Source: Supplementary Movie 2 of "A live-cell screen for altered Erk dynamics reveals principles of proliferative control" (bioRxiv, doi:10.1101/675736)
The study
The authors film a live biosensor of Erk kinase activity in cultured primary mouse skin keratinocytes, screen kinase inhibitors for effects on Erk activity over time, and use drugs and light-controlled Ras activation to test how this relates to cell proliferation.

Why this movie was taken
It compares the keratinocytes with MCF10A human breast epithelial cells, a classic line for studying Erk, at different doses of epidermal growth factor (EGF). Six panels: top row MCF10A, bottom row keratinocytes; left to right 0, 0.2 and 100 ng/mL EGF, added to growth factor-free medium. Greyscale shows the Erk reporter KTR-BFP, which is read from its location: mostly in the nucleus (bright nucleus) when Erk activity is low, moving to the cytoplasm (dark nucleus) when Erk activity is high. Cells also carry the nuclear marker H2B-RFP, not shown. 10X objective, one frame every 3 min for about 4 h; timer hh:mm, 00:00 to 03:48. When EGF was added relative to the first frame is not stated exactly. Scale bars 30 µm.

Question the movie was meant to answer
How does Erk activity in individual cells behave over time at each EGF dose, and does this differ between the two cell types?

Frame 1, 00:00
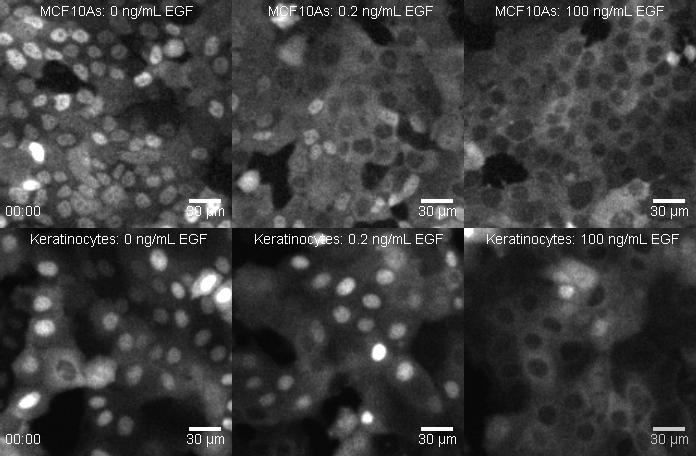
Both epithelial sheets carry the same signalling chain: EGF binds its receptor, which drives Ras, Raf and MEK to activate Erk. Active Erk phosphorylates the KTR reporter, weakening its nuclear import and favouring export, so the reporter leaves the nucleus within minutes and returns when phosphatases win. Its location therefore follows the kinase balance in each cell, while overall brightness mainly reflects expression level. The experiment asks whether EGF dose sets a steady Erk level or changes how often cells pulse, and whether the two cell types differ.

The doses already separate the cells at 00:00, so EGF has probably been acting for at least several minutes. Without EGF, most cells of both types hold the reporter in their nuclei, meaning low Erk. One keratinocyte near a gap has a dark nucleus inside a brighter cytoplasm. This could be Erk activity without added EGF, but Cdk1 can also drive KTR export in late G2 (PMC7615346), and the evenly filled, rounded cell touching it is probably already in mitosis. At 100 ng/mL, nearly all readable nuclei in both types are dark, so Erk is broadly on. At 0.2 ng/mL the types diverge: MCF10A neighbours are mixed, many dark and some bright, while most keratinocytes remain nuclear-bright. The keratinocytes may be less sensitive to EGF, or caught between pulses; one frame cannot distinguish these.

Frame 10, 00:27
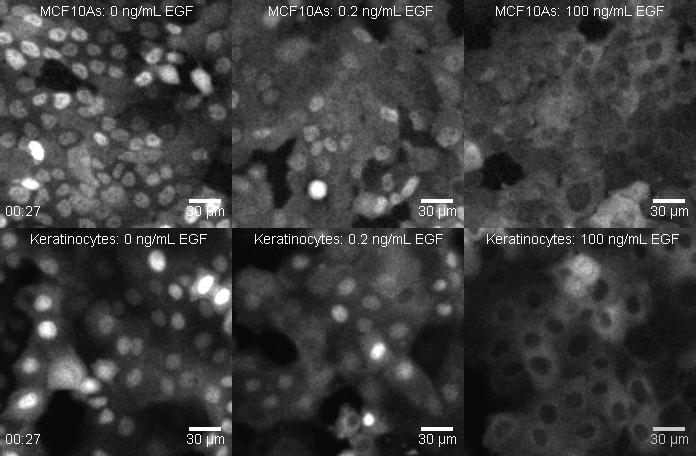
The EGF-treated cells have gone through a first Erk response, and dose now separates a transient from a more sustained signal. At 0.2 ng/mL, keratinocytes fire almost together: by 00:06 nearly every nucleus has emptied of KTR, apart from two laggards that dim between 00:09 and 00:15. From about 00:18 the reporter re-enters, and by 00:27 most nuclei are bright again. These keratinocytes are therefore sensitive to low EGF and had simply not yet responded.

Neighbouring MCF10A cells also lose their dark nuclei, so their Erk is falling too. At 100 ng/mL, keratinocyte nuclei stay dark, while many MCF10A nuclei fade toward cytoplasmic brightness, suggesting partial adaptation. Such declines probably reflect Erk-driven feedback on SOS and Raf plus receptor internalisation.

Without EGF, Erk stays mostly low, but cells are dividing. The keratinocyte with the dark nucleus fills evenly by 00:03 and stays without a visible nucleus, so its nuclear envelope has probably broken down for mitosis; the rounded cell beside it splits at 00:18–00:21. Two unstimulated MCF10A cells also show dark nuclei at about 00:06–00:12, fill evenly and then contract into rounded cells. In all three, Cdk1 as well as Erk could have driven the pre-mitotic export of KTR.

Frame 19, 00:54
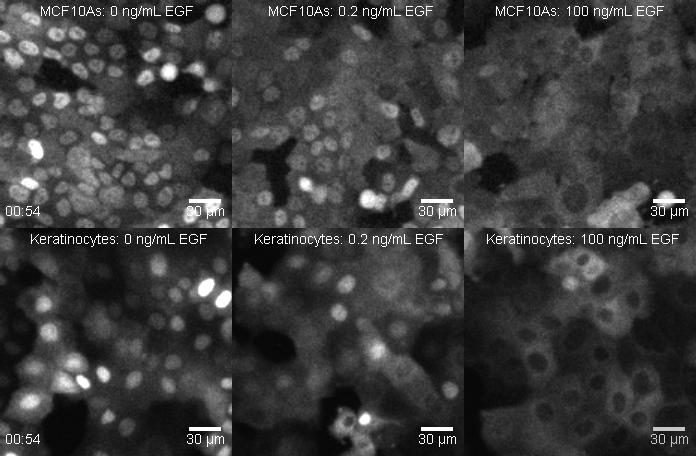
After the first shared wave, low-dose keratinocytes are no longer synchronous: Erk now fires in single cells and small groups. At 0.2 ng/mL, several keratinocytes, including two adjacent pairs in the upper sheet, empty their nuclei of KTR at about 00:30–00:36. Another upper cell has a dark nucleus at about 00:42, its second response after the shared wave, so the same cell can refire within half an hour. Pulses typically last about 15 minutes, close to the quarter-hour average in human keratinocytes (PMC7395546), and suggest fast activation closely followed by feedback. Most other cells stay nuclear-bright.

MCF10A cells at 0.2 ng/mL instead keep drifting down, with more nuclei becoming bright. At 100 ng/mL their nuclei nearly match the cytoplasm, consistent with partial adaptation, whereas most keratinocyte nuclei remain dark.

Division continues where Erk is low. Two rounded MCF10A cells split at about 00:39–00:45, one without EGF and one at 0.2 ng/mL, and an unstimulated keratinocyte that had filled evenly with KTR splits between about 00:45 and 00:54. The reporter cannot report Erk during mitosis, because the nuclear envelope is disassembled. Cells already committed to division probably finish it regardless of current EGF.

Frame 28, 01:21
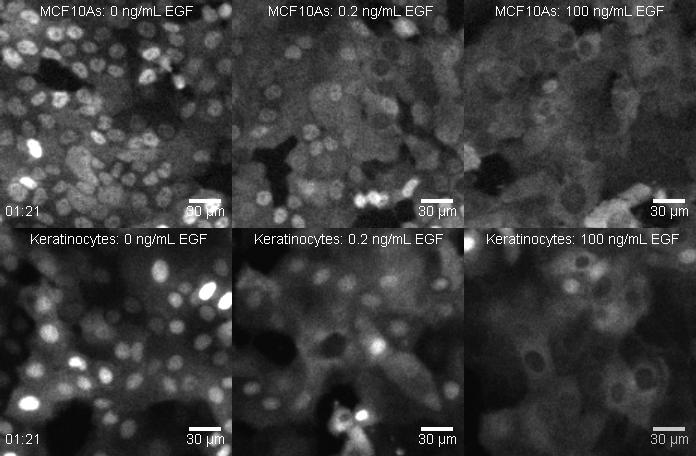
Keratinocytes at 0.2 ng/mL keep firing Erk a few cells at a time. An upper cell that fired at 00:42 empties its nucleus of KTR again at about 01:00–01:03 and has largely refilled it by 01:12, and a second cell dips at the same time. By 01:18–01:21 that second cell and another upper cell are losing nuclear KTR while neighbours stay bright. Individual feedback and recovery probably help set this timing, since the surrounding cells share the same ligand.

At 100 ng/mL, several keratinocyte nuclei lose contrast with their cytoplasm while others stay dark. That qualifies the "sustained" reading: adaptation may be reaching some cells, though softer focus could contribute.

Low-dose MCF10A cells no longer simply decline. Some nuclei fade or turn dark while others stay bright, so Erk is probably reactivating in a subset. At 100 ng/mL, MCF10A cells also vary, with a few clear dark nuclei among mostly even cells.

Without EGF, the divided keratinocytes rebuild their nuclei, and KTR concentrates into four compact daughter nuclei by about 01:03, as expected once a nuclear envelope can import it again. Two of these daughters then lose nuclear KTR one after the other, at about 01:12 and 01:18, so Erk can probably fire within half an hour of division. A second unstimulated MCF10A cell also divides at about 01:00.

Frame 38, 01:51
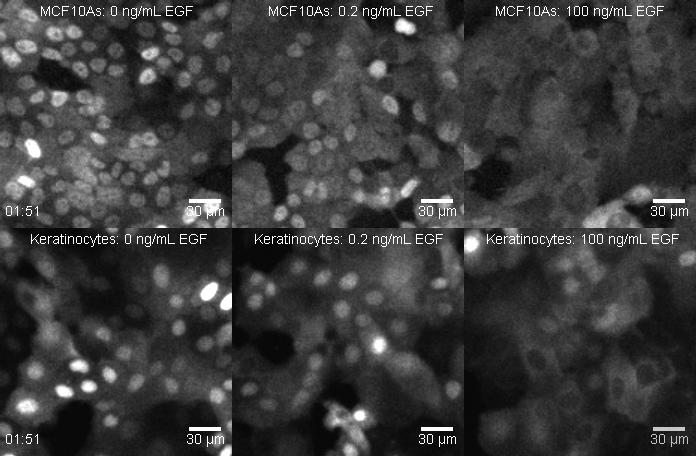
Keratinocytes without added EGF are pulsing Erk on their own. In a strip of cells at the sheet edge, one nucleus loses its KTR, is darkest near 01:36 and evens out by 01:42. The cell beside it then loses nuclear contrast by 01:48, so a shared local ligand may link them, though coincidence is possible. Nearby, the four daughter nuclei stay bright, one having refilled by 01:27, confirming low Erk there.

At 0.2 ng/mL most keratinocytes are nuclear-bright, but two upper cells pulse in turn, one at about 01:24–01:30 and its neighbour from about 01:33. A gap in the same sheet widens irregularly to 01:30, breaks into lobes and nearly closes by 01:51 as the cells around it spread.

Low-dose MCF10A cells show more bright nuclei, so Erk is falling again in many. One rounded cell appears two-lobed by 01:51, probably dividing. Another rounds up from about 01:33, having had a dark nucleus until 01:24 and an even one at 01:27. That order again fits export of KTR just before envelope breakdown, by Cdk1 or Erk, so this dark nucleus is not clear evidence of an EGF pulse.

At 100 ng/mL, some keratinocyte nuclei remain dark while an upper pair loses contrast by 01:45, supporting uneven adaptation; MCF10A nuclei stay nearly even with cytoplasm.

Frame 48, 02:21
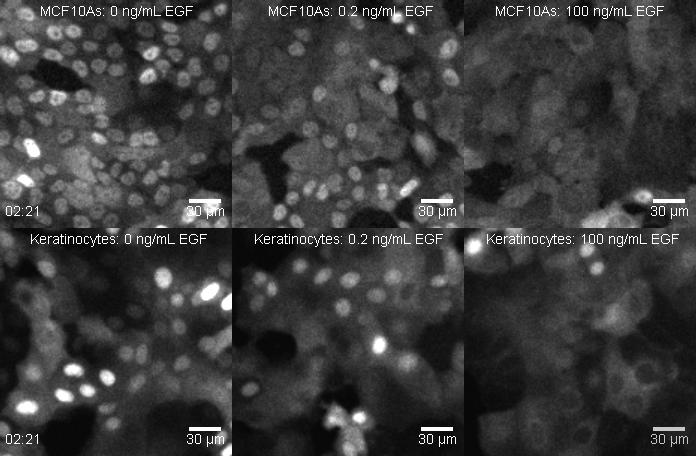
Keratinocytes keep producing Erk pulses that start and end cell by cell, even without added EGF. In the edge strip, the upper cell that fired at 01:36 has only partly refilled its nucleus and is losing contrast again by 02:21, while the cell below it loses its nuclear KTR between 02:06 and 02:21. Erk activity in adjacent cells again fits local ligand release, though it could be coincidence. One of the four daughter nuclei dims at 02:06 and has refilled by 02:21 while the others stay bright, so it had a brief, partial pulse, about 55 minutes after its previous one.

At 0.2 ng/mL, several lower keratinocytes lose nuclear contrast by 02:21, suggesting clustered activation. Meanwhile an elongated cell and an upper cell regain bright nuclei, so Erk is falling there.

At 100 ng/mL, dark nuclei persist in one keratinocyte group, showing lasting Erk activity. An upper pair, whose nuclei were dark at 01:30–01:39, has drawn KTR back into compact bright nuclei since about 02:00, so Erk has switched off in these cells despite abundant EGF.

Low-dose MCF10A cells complete one division, and a second rounded cell splits at about 02:03. Unstimulated MCF10A nuclei stay bright: their Erk remains quieter than in unstimulated keratinocytes.

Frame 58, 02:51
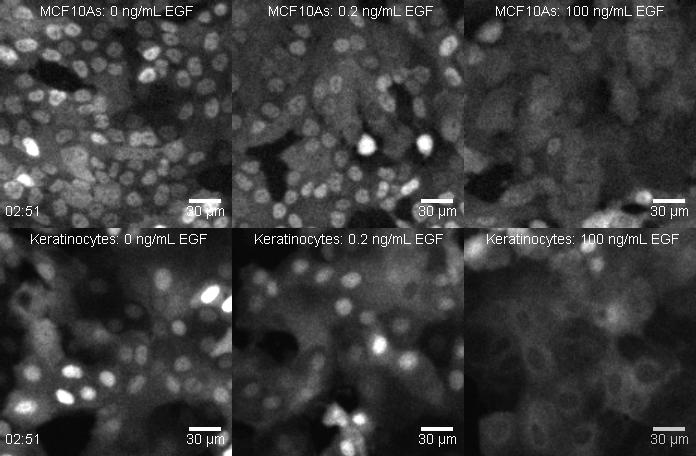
Low-dose MCF10A cells are entering division while Erk is low or falling in most of their neighbours. At 0.2 ng/mL, an elongated cell beside a gap contracts into a compact sphere between 02:21 and 02:36, and a second does so by about 02:42. The second had a distinct dark nucleus at 02:24–02:27 and filled evenly at 02:30, as expected if KTR leaves the nucleus in late G2 and then mixes when the envelope breaks down. Neither has split, so this is probably mitotic rounding; their brightness likely reflects thicker, concentrated cytoplasm rather than Erk. More surrounding nuclei now stand out as bright.

At 0.2 ng/mL, keratinocytes keep pulsing out of step. The brightest central cell spreads KTR out of its nucleus around 02:30–02:36, then refills it by 02:51. An upper cell loses its nuclear KTR by about 02:42, and some lower nuclei reappear as that clustered activation fades.

At 100 ng/mL, more keratinocytes show dark nuclei, so softer focus or a temporary dip may explain part of the earlier loss. MCF10A cells remain nearly even.

Without EGF, the upper keratinocyte in the edge strip has a clear dark nucleus at about 02:24–02:33, its second pulse after 01:36, and the cell below it stays active to 02:51, so spontaneous Erk activity can be brief or prolonged.

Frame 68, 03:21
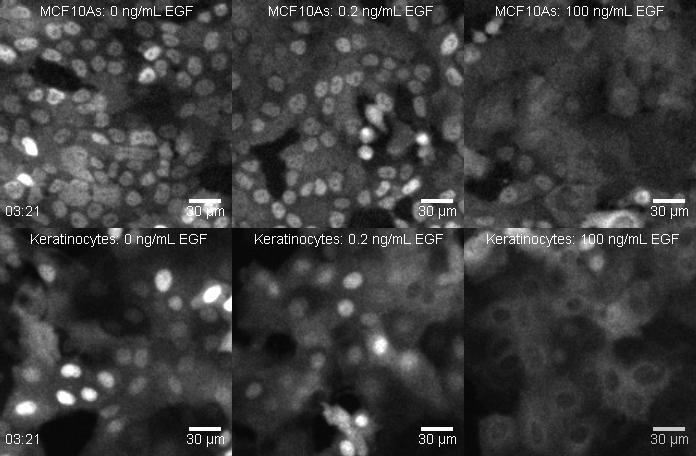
Keratinocytes at 0.2 ng/mL show again that one cell can fire Erk repeatedly under the same low dose. The bright central cell, which pulsed near 02:30–02:36, spreads KTR out of its nucleus again by 03:06 and has largely refilled it by 03:21. That interval of roughly half an hour fits feedback that shuts Erk off and then relaxes. It is not a fixed rhythm, because this cell had made only shallow dips in the two hours after the first shared wave. Its neighbour loses nuclear contrast around 03:00 and recovers less, so the two may share a local trigger. Several upper nuclei are also dark or faded by 03:21.

At 100 ng/mL, many keratinocytes keep distinctly dark nuclei, strengthening the case for sustained Erk in those cells. Without EGF, the lower edge-strip cell has its darkest nucleus near 03:06 and the upper one fires again at 03:12–03:18, while the bright daughter group beside them stays low in Erk.

Both rounded low-dose MCF10A cells divide, one by 02:57 and the other by 03:12, confirming mitosis. A third, just above, has a dark nucleus until 03:03, evens out and starts contracting. Surrounding nuclei remain mostly bright, so completing division evidently does not require high Erk in the neighbourhood. At 100 ng/mL, a few MCF10A nuclei near a gap become slightly brighter than their cytoplasm, suggesting further local adaptation.

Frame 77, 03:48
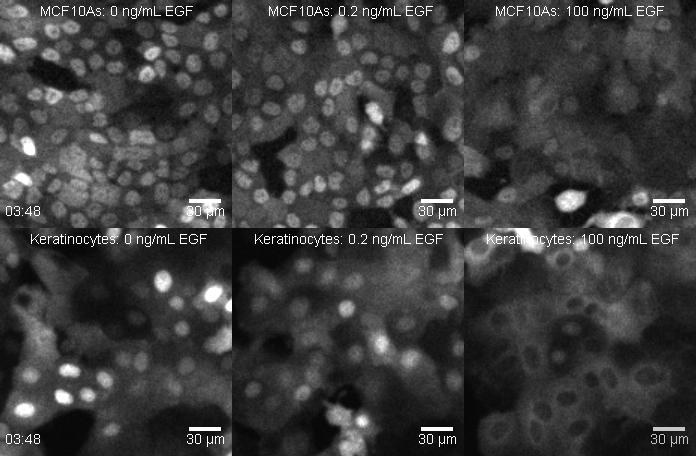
Keratinocytes end the movie still reading EGF dose in different temporal patterns. At 0.2 ng/mL, the central cell spreads KTR from its nucleus around 03:36–03:39, its third pulse since 02:30, and has partly refilled it by 03:48. Feedback that shuts Erk off and then recovers could allow this spacing of about half an hour, but neighbours keep other intervals. An upper neighbour that had been bright for most of the previous two hours also loses nuclear KTR by 03:36, then only partly regains it.

At 100 ng/mL, many keratinocyte nuclei are clearly dark, so Erk remains broadly active, although two nuclei brighter than their cytoplasm suggest exceptions with low Erk. Sharper focus probably helps reveal both groups. Without EGF, one upper edge cell activates Erk as the bright daughter group below stays quiet.

MCF10A Erk changes little: nuclei remain mostly bright at 0 and 0.2 ng/mL and nearly even at 100. At 100, a spread cell with a dark nucleus until 03:27 evens out at 03:30 and contracts from about 03:33 to 03:48. This order fits envelope breakdown and mitotic rounding, though no split is seen and detachment remains possible. At 0.2, a cell beside the earlier daughters rounds, then elongates and narrows at its middle by 03:48, probably starting division.

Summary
EGF activates Erk through its receptor, Ras, Raf and MEK. Active Erk drives KTR out of the nucleus, and phosphatases and feedback let it return. At 00:00, nearly all readable nuclei at 100 ng/mL were dark in both cell types, low-dose MCF10A cells were mixed, and most low-dose keratinocytes were still nuclear-bright. Those keratinocytes then fired almost together by 00:06 and recovered by about 00:27. Afterwards they pulsed singly or in small groups, each pulse lasting about 15 minutes. At 100 ng/mL, many keratinocyte nuclei stayed dark to 03:48, though some refilled (an upper pair from about 02:00) and soft focus obscured the middle of the movie. MCF10A cells instead adapted: by 00:54 their nuclei nearly matched the cytoplasm at 100 ng/mL, and at 0.2 ng/mL many nuclei became bright, with some reactivation around 01:21. Without EGF, MCF10A cells stayed quiet while most readable keratinocytes pulsed spontaneously. Cells of both types divided without EGF. Receptor internalisation and negative feedback probably explain the declines, but neither was measured.

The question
The movie answers this largely for keratinocytes and partly for MCF10A. Among nuclei that could be followed, after 00:18, 30 of 33 unstimulated keratinocytes lost and regained nuclear KTR at least once and 21 at least twice; at 0.2 ng/mL these were 29 and 21 of 37. Only 10 of 76 unstimulated MCF10A nuclei did so, one of them twice. Low-dose MCF10A nuclei fluctuated more slowly (21 of 35). These counts shift with the threshold, but the contrast between unstimulated cell types does not. So keratinocytes pulse with or without low EGF, add one shared response when EGF arrives, and show lasting activation at 100 in many cells. MCF10A cells mainly show a graded decline: high to intermediate at 100, and mixed to mostly low at 0.2, with little activity at 0. One field per condition, uncertain EGF timing and variable focus limit firm frequencies, and brief MCF10A pulses at 100 could be missed.

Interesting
First, low-dose keratinocytes refire without a clock. The central cell fires at 02:33, 03:06 and 03:36 after two hours of only shallow dips, while an upper cell fires at 00:12, 00:42, 01:03, 01:33 and 02:42. Feedback may set a minimum gap and chance the rest. Confidence is good for the irregularity and low for the mechanism. Paired light-driven Ras pulses at varied intervals would test for a refractory period.

Second, two adjacent edge keratinocytes without EGF activate within about 6–12 minutes of each other three times (near 01:36–01:48, 02:21–02:27 and 03:06–03:15), with either one leading. Local ligand shedding could couple them, but this is one pair and coincidence remains possible. Testing whether neighbours correlate beyond chance, then blocking ADAM17 or the EGF receptor, would help.

Third, at least seven cells show a dark nucleus just before they fill evenly and enter apparent mitosis: one keratinocyte and two MCF10A cells without EGF, three MCF10A cells at 0.2 and probably one at 100. This may be Erk activity, but Cdk1 can also move Erk-KTR in late G2 (PMC7615346). The sequence is clear; its cause is open. A Cdk1-insensitive KTR, or MEK and Cdk1 inhibitors compared at that stage, would separate them. Until then, some dark nuclei in proliferating cells should not be counted as Erk pulses.

